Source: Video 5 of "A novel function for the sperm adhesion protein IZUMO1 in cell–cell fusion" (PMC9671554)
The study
The authors express gamete surface proteins, including sperm IZUMO1 and its egg receptor JUNO, in cultured mammalian cells that do not normally fuse, and test with live imaging, content mixing and mutants whether any of them affects cell-cell fusion.

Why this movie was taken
It is part of the live-imaging assay. BHK (baby hamster kidney) cells were transfected with plasmids for cytoplasmic RFP and for mifepristone-inducible IZUMO1 tagged with Venus; recording began 3-4 h after induction. This file is the bright-field channel only of a recording also shown in fluorescence, so neither RFP nor Venus is visible and transfected cells cannot be told from untransfected ones here. Single panel, spinning disk system, 10x objective, one image every 6 min for 12 h; the printed clock (h:min) runs from 00:06 to 12:00. Five focal planes were recorded per time point; which is shown is not stated. Scale bar 50 µm.

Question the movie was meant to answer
How do cells in a culture expressing IZUMO1 behave over 12 h, and what happens at the boundaries between neighbouring cells?

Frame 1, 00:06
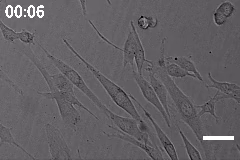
These are BHK cells, fibroblast-like kidney cells that crawl, divide and touch their neighbours but normally keep their plasma membranes separate. Some have been made to express IZUMO1, a single-pass protein that sperm use to bind JUNO on the egg. Whether IZUMO1 only docks the gametes or can also help merge membranes is the question here. Merging two bilayers costs energy, because hydration and electrostatic repulsion hold them apart, so cells generally need a fusogen to do it. If IZUMO1 can supply that activity, touching cells should lose the boundary between them and pool their cytoplasm and nuclei into one syncytium.

Induction began 3-4 h ago, but IZUMO1 has probably not yet built up: the fluorescence version of this recording shows no detectable Venus in this field at this time, so the contacts seen now are a baseline of ordinary adhesion. The culture is sparse and looks healthy: most cells are spread, spindle-shaped and drawn out into long processes, many lying roughly parallel. Several lie flank to flank or tip to body, and the slender neighbours in the centre still have a distinct edge between them. The broad, flat cell beside them shows one clear nucleus with nucleoli. A compact two-lobed pair at the upper right may be recent daughters of a division, which matters because division also yields paired nuclei. I see no clear syncytium yet.

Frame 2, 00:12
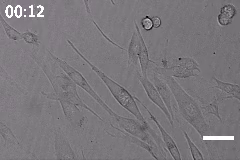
The cells have kept their arrangement, and no pair has clearly fused in these six minutes. The whole field has shifted together and the focal plane has changed, so neither the common displacement nor the fainter edges of the flat cells should be read as crawling or membrane loss. The slender neighbours in the centre still show a line between them, so their membranes probably remain separate.

The two cells beside the top of the broad flat cell are the ambiguous case: their outlines were distinct before and now run together into one compact patch. That could be overlap, a change of shape or the new focus. Fusion would have to leave a shared outline around both nuclei that lasts.

The compact pair at the upper right now shows rounder lobes and a sharper cleft, which fits two separate cells, perhaps daughters, though focus contributes. Any IZUMO1 already at the surface has produced no recognisable syncytium here yet.

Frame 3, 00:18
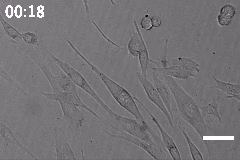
The clearest change is in the two slender cells touching in the upper centre. The left one has drawn in its lower end and become short and rounded, while its partner stays long and thin. A fibroblast does this when its adhesions release and actomyosin contraction pulls the cell body in, so retraction is the likeliest reading; early rounding for mitosis is also possible. The rounded cell still has a curved lower border against its partner, though the edge between them is harder to follow higher up. Contact is therefore close, but nothing yet shows shared cytoplasm.

The ambiguous patch above the broad flat cell now has a tapered process on one side, a ragged, probably ruffling margin on the other, and a line inside it. That weakens the case for fusion and favours two overlapping cells. The compact pair at the upper right has a shallower cleft, but focus has shifted again, so this is not evidence of merging. The slender neighbours in the centre remain separate.

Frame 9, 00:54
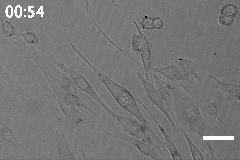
The cells are remodelling their contacts, and no boundary has been lost for good. At the upper left, two cells whose bodies nearly touched have pulled apart, leaving a thinning thread, probably a retraction fibre or a late division bridge; this is the opposite of fusion. A slender process at the upper centre keeps its far end in place while its tip grows roughly 40 µm to reach the slender cell, fastest near the end. Microtubules and actin at the tip probably drive this extension, giving IZUMO1, if present, a new contact to act on.

The small round pair near the top deserves watching: since about 00:48 its outline has become boxy and its contact broader. A line still divides it, so adhesion or spreading explains it better than fusion.

The rounded cell has re-elongated along its partner without dividing, which makes mitotic rounding unlikely. The patch above the broad flat cell has flattened, with a faint internal line persisting.

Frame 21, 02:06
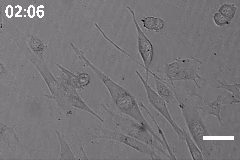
The upper-centre pair looks most like a merger by shape. The compact cell spreads against its slender partner around 01:06-01:18 and their dividing edge fades by 01:30, though a ruffled margin still stands out along the flank until about 01:48; by 02:06 they form one fuller spindle with a single outline. Membrane merger would let the two cytoplasms round out together like this, but one cell sliding over or under the other could look similar, and I cannot count two nuclei. In the fluorescence version of this recording neither of these cells carries detectable IZUMO1-Venus, whereas the ragged cell at the upper left does from about 01:06, so overlap is the likelier reading here.

Division is clear in the left-centre spindle cell. It draws in from about 01:24, is round by 01:42 with one process still anchored, and is two daughters by 01:48, one re-spreading along that process by 01:54. Cortical actomyosin probably drives the rounding and cleavage, so paired cells alone say nothing about IZUMO1.

The patch above the broad flat cell has drawn in its long process and become one sheet without a clear internal line, which reopens fusion there. The small top pair has a shallower cleft, but a line persists. The upper-right pair stays two-lobed.

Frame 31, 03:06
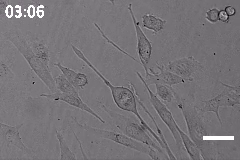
Two more paired-cell cases turn out not to need fusion. The sheet above the broad flat cell resolves into two cells: a spindle-shaped one emerges along its lower side from 02:36 and is distinct by 02:48. I was wrong to reopen fusion there; overlap hid the boundary. In the upper-right pair, both cells round up by 02:36, and the larger one becomes two small spheres between 02:54 and 03:06. This is most likely mitosis, making three cells.

At the upper left, the elongated cell extends a thin lamella roughly 40 µm past its ragged neighbour, mostly between 02:24 and 02:48, probably by actin-driven protrusion. They now overlap, but the neighbour's granular body remains distinguishable.

The large central spindle contracts late into a compact body with thin tails, perhaps beginning mitosis. The upper-centre spindle keeps its single outline, so fusion remains possible. The small top pair has lost a clear dividing line and gained a ruffled rim, making it another candidate, though spreading or overlap could hide the boundary.

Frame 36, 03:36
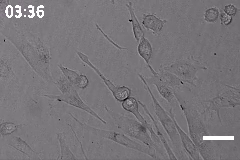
The upper-centre pair comes apart into two cells, so its single spindle outline was not a merger. An edge reappears along its length by 03:24, and by 03:30 the slender cell has slid up relative to the plump one, leaving them joined end to end by a narrow contact at 03:36. Neither rounds up or shows a chromosome plate first, so a division is unlikely. The cells had most likely overlapped, and crawling and contraction now separate them. The process reaching this pair also lets go and shortens, ending in a bent tip.

The large central spindle does divide, as suspected. Its chromosomes line up in a plate across its long axis from 03:12 to 03:24. By 03:30 two chromosome sets lie either side of a new boundary, and by 03:36 two rounded daughters are pinched apart, probably by an actomyosin ring, each keeping one old process.

At the upper right, the undivided cell separates from the two small daughters. The small top pair stays unresolved.

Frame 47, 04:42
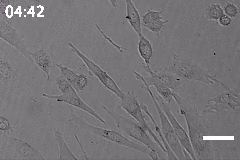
Recovery from mitosis dominates this interval, and the new sisters re-adhere without rejoining. The central daughters lose their rounded shape by 03:48, as mitotic cortical tension probably relaxes and adhesions rebuild. The upper one then stretches into a spindle by 04:42. The lower one sends a broad, ruffled lamella toward the old cleavage site, probably by actin-driven protrusion. They touch only at a narrow tip, so even renewed contact leaves two bodies.

At the upper left, the elongated cell crawls on past its neighbour in the direction of its earlier lamella. Its nucleus-bearing body moves roughly 30 µm away by 04:24 and its rear thins to a tail that still touches the granular cell. The granular cell emerges as a compact, tailed body with its own outline, so the two had overlapped and not merged. The plump and slender upper-centre cells also stay distinct, joined by a thin neck. On the right, a slender process now bridges two flat cells, making a new contact.

The lower-left cell rounds by 04:00, perhaps entering mitosis, but no division is visible. The upper-right trio is touching again with three outlines. The small top pair keeps one spiky outline, still compatible with overlap or fusion.

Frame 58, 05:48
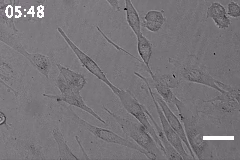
The central sisters now move apart by directed migration. The upper one extends its leading process about 30 µm away from its sister by 05:18, and its nucleus-bearing body follows while the tip stalls. This is the usual fibroblast sequence of protrusion, adhesion, then contractile pull. Its rear thins into a neck against the lower sister, so contact persists but shows no sign of pooling.

The left-centre daughters do the reverse. The upper one spreads over the gap and across its sister's lobe from about 05:06, and by 05:48 the edge between them is hard to trace. I would favour overlap, since similar patches here have come apart, but they join the fusion candidates.

In the small top pair, the outline is rounder and a line crosses it again, which weakens the case for fusion. Two upper-right cells have broadened their contact but keep a waist. The slender process regrows late and reaches the plump cell's tail again, probably by renewed tip protrusion. No syncytium is convincing yet.

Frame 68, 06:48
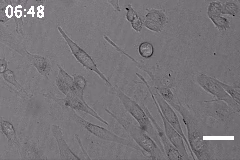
Mitosis now separates the upper-centre pair for good, giving the strongest evidence yet that these two cells never fused. From about 06:00 the slender cell draws in, loses its neck to the plump one by 06:18, and is two small rounded daughters by 06:30, lengthening again by 06:48. The plump cell then withdraws its own ends and becomes a sphere by 06:48, with a line across it at 06:36 that is probably its chromosome plate. Each cell keeps its own division, though the close timing could mean they are sisters.

At the left edge, a flat cell rounds by 06:18 and is two daughters by 06:36, already spreading again.

The left-centre patch weakens as a fusion candidate: a cleft deepens between the pointed cell and its rounded neighbour by 06:36, so overlap probably hid the boundary. The upper central sister contracts its rear, leaving only a faint thread to the other. The small top pair spreads with a ruffled rim and stays unresolved.

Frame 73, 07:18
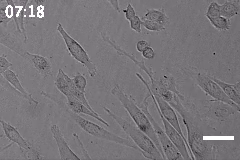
The central sisters now break their last contact, so their long-lasting link never became shared cytoplasm. A gap opens between their tips by 07:06. The upper sister then loses about 35 µm of tail by 07:12, far faster than it crawls. That speed suggests rear adhesions gave way and actomyosin tension snapped the tail in. By 07:18 it pushes out a new ruffled lamella from the same end, and the lower sister's freed tip is ruffling too, probably through renewed actin assembly.

The plump cell cleaves between 06:48 and 06:54, confirming that the line across it was probably its chromosome plate. Its daughters stay round and touching, with a sharp border.

The small top pair loses ground as a fusion candidate: a clear line now crosses it, with a notch in its outline, most easily read as two apposed cells, although sharper focus helps. A spiky daughter of the slender cell now touches this pair through a narrow tip, a new contact to follow. The upper-right trio keeps three borders.

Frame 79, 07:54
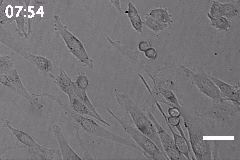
Another cell in the crowded right-centre bundle goes through mitosis, showing that its close contacts had not become shared cytoplasm. The cell draws in from a spindle to an oval between 07:24 and 07:36, keeping a thin lower process. A band across it, probably its chromosome plate, is visible by 07:36. By 07:48 it is two round daughters with a sharp border, so cleavage took about one frame interval. Cortical tension probably drives the rounding, which frees its outline from its flanking neighbours.

The slender cell's two spiky daughters now pose a new question. Their waist fills in, and by 07:54 they look like one smooth spindle. Fusion, or regression of an incomplete division, could do this, but spreading and overlap have hidden borders before, so this remains only a candidate. The small top pair beside them still shows a faint internal line.

The upper central sister crawls on roughly 10 µm, its leading end broadening into a ruffled margin. The plump cell's daughters remain round and separate.

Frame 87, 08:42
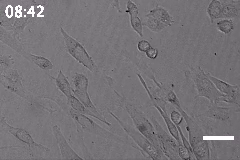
The separated central sisters begin to reach for each other. Thin, faint lamellae extend into the gap between them from about 08:30, and by 08:42 only a small gap remains, probably through actin-driven protrusion at both facing ends. In the fluorescence version of this recording both sisters have carried IZUMO1-Venus since about 07:36-07:48, while still far apart, so each makes its own IZUMO1 before they touch.

Division continues in the right-centre bundle, again giving touching cells that stay separate. The plump cell below the previous daughters rounds up by 08:00 and is two bright spheres by 08:12. They flatten from 08:18, and the upper one becomes a spindle with a long process by 08:36, probably as cortical tension relaxes and adhesions rebuild. The earlier sisters recover unequally: the lower thins into a slender cell by about 08:18, while the upper is still rounded at 08:42.

The slender cell's daughters lose their case for fusion. A waist returns by 08:12 and deepens into two bodies joined by a narrow neck, so overlap or close apposition probably made the smooth spindle at 07:54.

In the upper-right trio, the lower cell contracts into a compact body and detaches. The left-centre cleft widens between the pointed cell and its teardrop-shaped neighbour. The plump upper-centre cell's daughters remain round nearly two hours after cleavage, perhaps because they adhere poorly. The small top pair remains unresolved.

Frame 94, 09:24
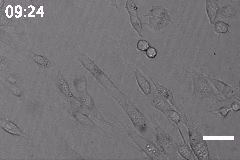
The central sisters meet again, and the boundary between them is lost. The upper sister reverses direction: its lower end protrudes first and joins the lower cell's lamella between 08:48 and 09:00, and by 09:06 one continuous band links the two bodies. Its upper end then retracts, mostly between 09:06 and 09:24, and the nuclear region travels roughly 50 µm over the interval toward the other cell. Overlapping lamellae could make such a band, and fainter focus at 09:24 also hides edges. However, in the fluorescence version of this recording IZUMO1-Venus spans the gap from 08:54 and brightens along the bridge until 09:18, as expected if the two membranes have merged and their contents can pass. Both cells made their own IZUMO1 before touching, which would put the protein on both sides of the contact.

In the right-centre bundle, a slender cell's body slides up its long process past its rounded neighbour, roughly 80 µm in all, probably pulled by actomyosin and microtubule motors along an anchored leading process. The rounded neighbour is re-elongating.

At the right, a flat cell gathers into a compact body by 09:18, with two small bodies there at 09:24. This is probably division, though I see no chromosome plate. The slender cell's daughters again have a shallower waist, while the plump cell's stay round and separate.

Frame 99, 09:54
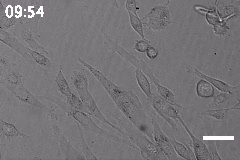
The two central sisters draw together into one body, and fusion now explains it better than overlap. The upper sister's dark granular region, probably organelles beside the nucleus, moves about 40 µm toward the lower body, mostly by 09:48, while its tail follows. From 09:42 the two look like one broad spindle whose outline persists as focus sharpens, weakening the idea that focus hid the border. A faint line along the widened flank at 09:54 could be the edge of a lamella, and two nuclei cannot be counted in bright field. In the fluorescence version of this recording IZUMO1-Venus fills one continuous outline with two dimmer ovals, probably the two nuclei, moving toward each other, and bright Venus spots, first seen in the lower cell, are also in the upper half from about 09:30. That is the pattern expected of a binucleate syncytium, although a membrane-bound tag alone cannot fully exclude close overlap.

At the right, a flat cell retracts and rounds by 09:54, probably entering mitosis as cortical tension rises and adhesions release. The small bodies below it re-spread, supporting the suspected division.

The plump cell's daughters finally roughen at their margins from 09:48, perhaps starting to spread, with their border intact. The slender cell's daughters regain a narrow neck, again against fusion. Debris now obscures the upper-right trio's borders.

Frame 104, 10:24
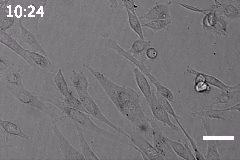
The rounded cell at the right probably divides, again giving two bodies beside a neighbour it never merged with. It stays round through 10:12, elongates with two bright internal zones at 10:18, probably separating chromosome sets, and becomes two unequal, touching bodies by 10:24. The lower one's knobbly margin suggests blebbing under high cortical pressure, common in cytokinesis; a dying cell could also look like this, so re-spreading will be the test.

The small top pair now reads as two apposed cells: a sharp border crosses it at 10:24, with a spindle-shaped lower cell drawing out its own process. In the fluorescence version of this recording a dim seam runs along the same border although both cells carry IZUMO1-Venus, so touching and expressing IZUMO1 has not been enough to merge them so far.

The plump cell's daughters part ways: the upper one flattens from about 10:18 while its sister stays round, so they recover adhesion independently.

The joined central body keeps pulling in its upper end and broadens around one granular cluster. One oval, probably a nucleus, shows beside the granules in bright field; the fluorescence version shows two dimmer ovals lying side by side inside one Venus-filled outline, which supports fusion and a gathering of the nuclei.

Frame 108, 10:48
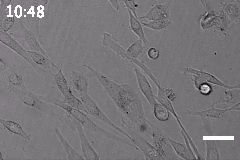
A further mitosis is probably beginning in the right-centre bundle. The lower cell there keeps a spindle shape through 10:42, then draws in to a smooth oval by 10:48. Rising cortical tension and loss of adhesion probably drive this fast rounding. Its outline stands clear of the flanking cells, so they had not merged; a chromosome plate is not yet visible.

Beside it, the granular body of the long cell shrinks from about 10:36 into a small, ragged knob, while the long process running past it broadens at its far tip into a ruffled lamella. This fits a rear that retracts and ruffles while a leading edge spreads, but overlap with the slender cell below hides where one cell ends.

At the right, the upper of the two new bodies flattens against its neighbour, supporting division. The lower loses its knobs by 10:30 but remains a bright sphere, so its survival is unsettled.

The plump cell's upper daughter spreads into an angular shape against the long cell's process, a new contact with a visible border; its sister stays round. The broad central body keeps one outline with no border returning, as a fused cell should.

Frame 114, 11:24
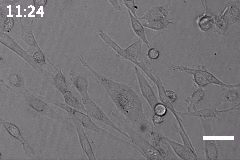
The suspected mitosis in the right-centre bundle completes, again giving separate cells in a crowded place. The rounded cell stays a smooth oval through 11:06 and is two touching bodies by 11:12, so cleavage fits within about one frame interval. The upper daughter stays a tight, bright sphere, while the lower is flatter and roughens at its margin by 11:24, suggesting that adhesion returns first there.

The small top pair loses its sharp border again from about 11:12, leaving a row of granules where the line was. In the fluorescence version of this recording, where both cells carry IZUMO1-Venus, the dim seam between them also fills in by 11:24. That makes them a second fusion candidate, but this border has faded and returned before, so one cell sliding over the other is as likely.

At the right, the bright sphere passes the re-spreading test. It loses its strong refractility from about 11:00, sends out a process by 11:12, and is a spread, ragged cell clear of its neighbours by 11:24. Adhesion and actin protrusion are probably resuming, making a dying cell unlikely and supporting division.

The broad central body extends its upper process roughly 15 µm and behaves as one cell around one granular cluster, which fits fusion. The plump cell's upper daughter now shows a fainter border with the long process, but flattening or overlap could explain this.

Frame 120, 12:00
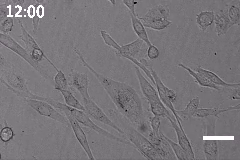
The culture ends still dividing, crawling and re-forming contacts, with the broad central body as its one probable syncytium. That body has kept a single outline and a single granular cluster since the sisters met, and no border has come back. In the fluorescence version of this recording it is filled throughout with IZUMO1-Venus, so fusion of two IZUMO1-expressing sisters is the best reading, although bright field alone shows neither the protein nor the mixing.

The lower-left spindle cell draws in abruptly between 11:30 and 11:36, keeps a thin tail for a while, and is a smooth sphere by 12:00, probably entering mitosis. The granular cell at the upper left, a strong IZUMO1-Venus expresser, has also become a small, dark-speckled sphere by 11:36; whether it is dividing or dying is unclear.

In the right-centre bundle, the bright daughter sphere loses refractility by 11:54 and is flattened among its neighbours by 12:00, as adhesion probably returns. Its borders there are hard to follow. Just above, the long process and the knob-bearing cell, which ran together, part into two strands with a gap. At the right, two cells that looked like one spindle at 11:42-11:54 show a cleft again, so overlap had probably hidden their boundary.

The plump cell's lower daughter becomes teardrop-shaped where a slender neighbour's tip meets it, with a visible border. The small top pair shows no clear line at the end and stays undecided.

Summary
BHK cells crawl by actin-driven protrusion, adhesion and actomyosin pulling, and let go of the substrate to divide. Fusion would need an active fusogen, possibly IZUMO1, to merge touching membranes. Through the movie, cells kept making and breaking contacts, and most apparent mergers came apart. The upper-centre pair looked like one spindle by 02:06 but separated by 03:36. Mitosis also exposed separate cells within contacts: the slender cell divided by 06:30 and its plump partner by 06:54. Further divisions followed in the crowded right-centre bundle by 07:48, 08:12 and 11:12.

The central spindle divided between 03:30 and 03:36. Its daughters lost contact by 07:06, and by 07:12 one had snapped in about 35 µm of tail. From about 08:30 both reached toward each other, their tips joined between 08:48 and 09:00, and from 09:42 to 12:00 they shared one broad outline whose border never returned. This is the probable fusion event of the movie, about five and a half hours after the same two cells were born. The small top pair, bordered at 10:24, lost its line again from about 11:12 and is undecided.

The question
The movie answers partly. Bright field shows that cells migrate, overlap, divide and re-adhere, that boundaries persist or return at most contacts, and that the fully separated central sisters rejoin for good (compare 07:48, 09:00, 09:54 and 12:00). It shows neither IZUMO1 nor mixing, and I cannot count two nuclei in the joined body. The fluorescence version of the same recording fills that gap: both sisters carry IZUMO1-Venus from about 07:36-07:48 while still apart, the signal bridges them at 08:54 and strengthens through 09:18, and two dimmer ovals, probably nuclei, come together inside one Venus-filled outline. Its caption places cytoplasmic mixing at 09:00. The upper-centre pair and the right-centre bundle show no detectable Venus during their contacts, so their separateness is not evidence against IZUMO1; it is closer to an internal negative control. The small top pair at 10:24 is the counterexample, two expressing cells in contact with a border. In the study's EFF-1 recording, sister cells with a known fusogen also rejoin into one binucleate spindle. Together this supports bilateral fusion, with IZUMO1 on both cells. One event cannot give a rate or prove cause, but the same group reports elsewhere that ectopic mouse IZUMO1 induces cell-cell fusion [PMC10883674].

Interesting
First, the cells that fuse are sisters that had separated completely. I am confident of the separation and reunion, and fairly confident of merger. An alternative is that one lamella lay closely over the other cell, since Venus marks a membrane protein. Membrane and nuclear labels in optical sections, or photobleaching cytoplasmic RFP in one half, would decide.

Second, the plump cell's daughters recover adhesion slowly and unequally. Both stay round for about three hours after 06:54; one flattens from 10:18, while the other is still rounded at 12:00. Many other daughters re-spread within 20-60 minutes, although one left-centre daughter also kept a round outline for hours. Both plump daughters show IZUMO1-Venus from about 10:12, so expression alone does not explain the difference; unequal inheritance of adhesion proteins or poor health are guesses. Imaging paxillin, integrins and a viability dye could test this.

Third, cells repeatedly slide across one another, suggesting weak contact inhibition of locomotion. I am moderately sure, because depth is not resolved. Cells without detectable Venus do it too, so IZUMO1 is probably not the cause. Tracking collisions in IZUMO1-expressing and empty-vector cells, with membrane labels, would show whether IZUMO1 changes it.

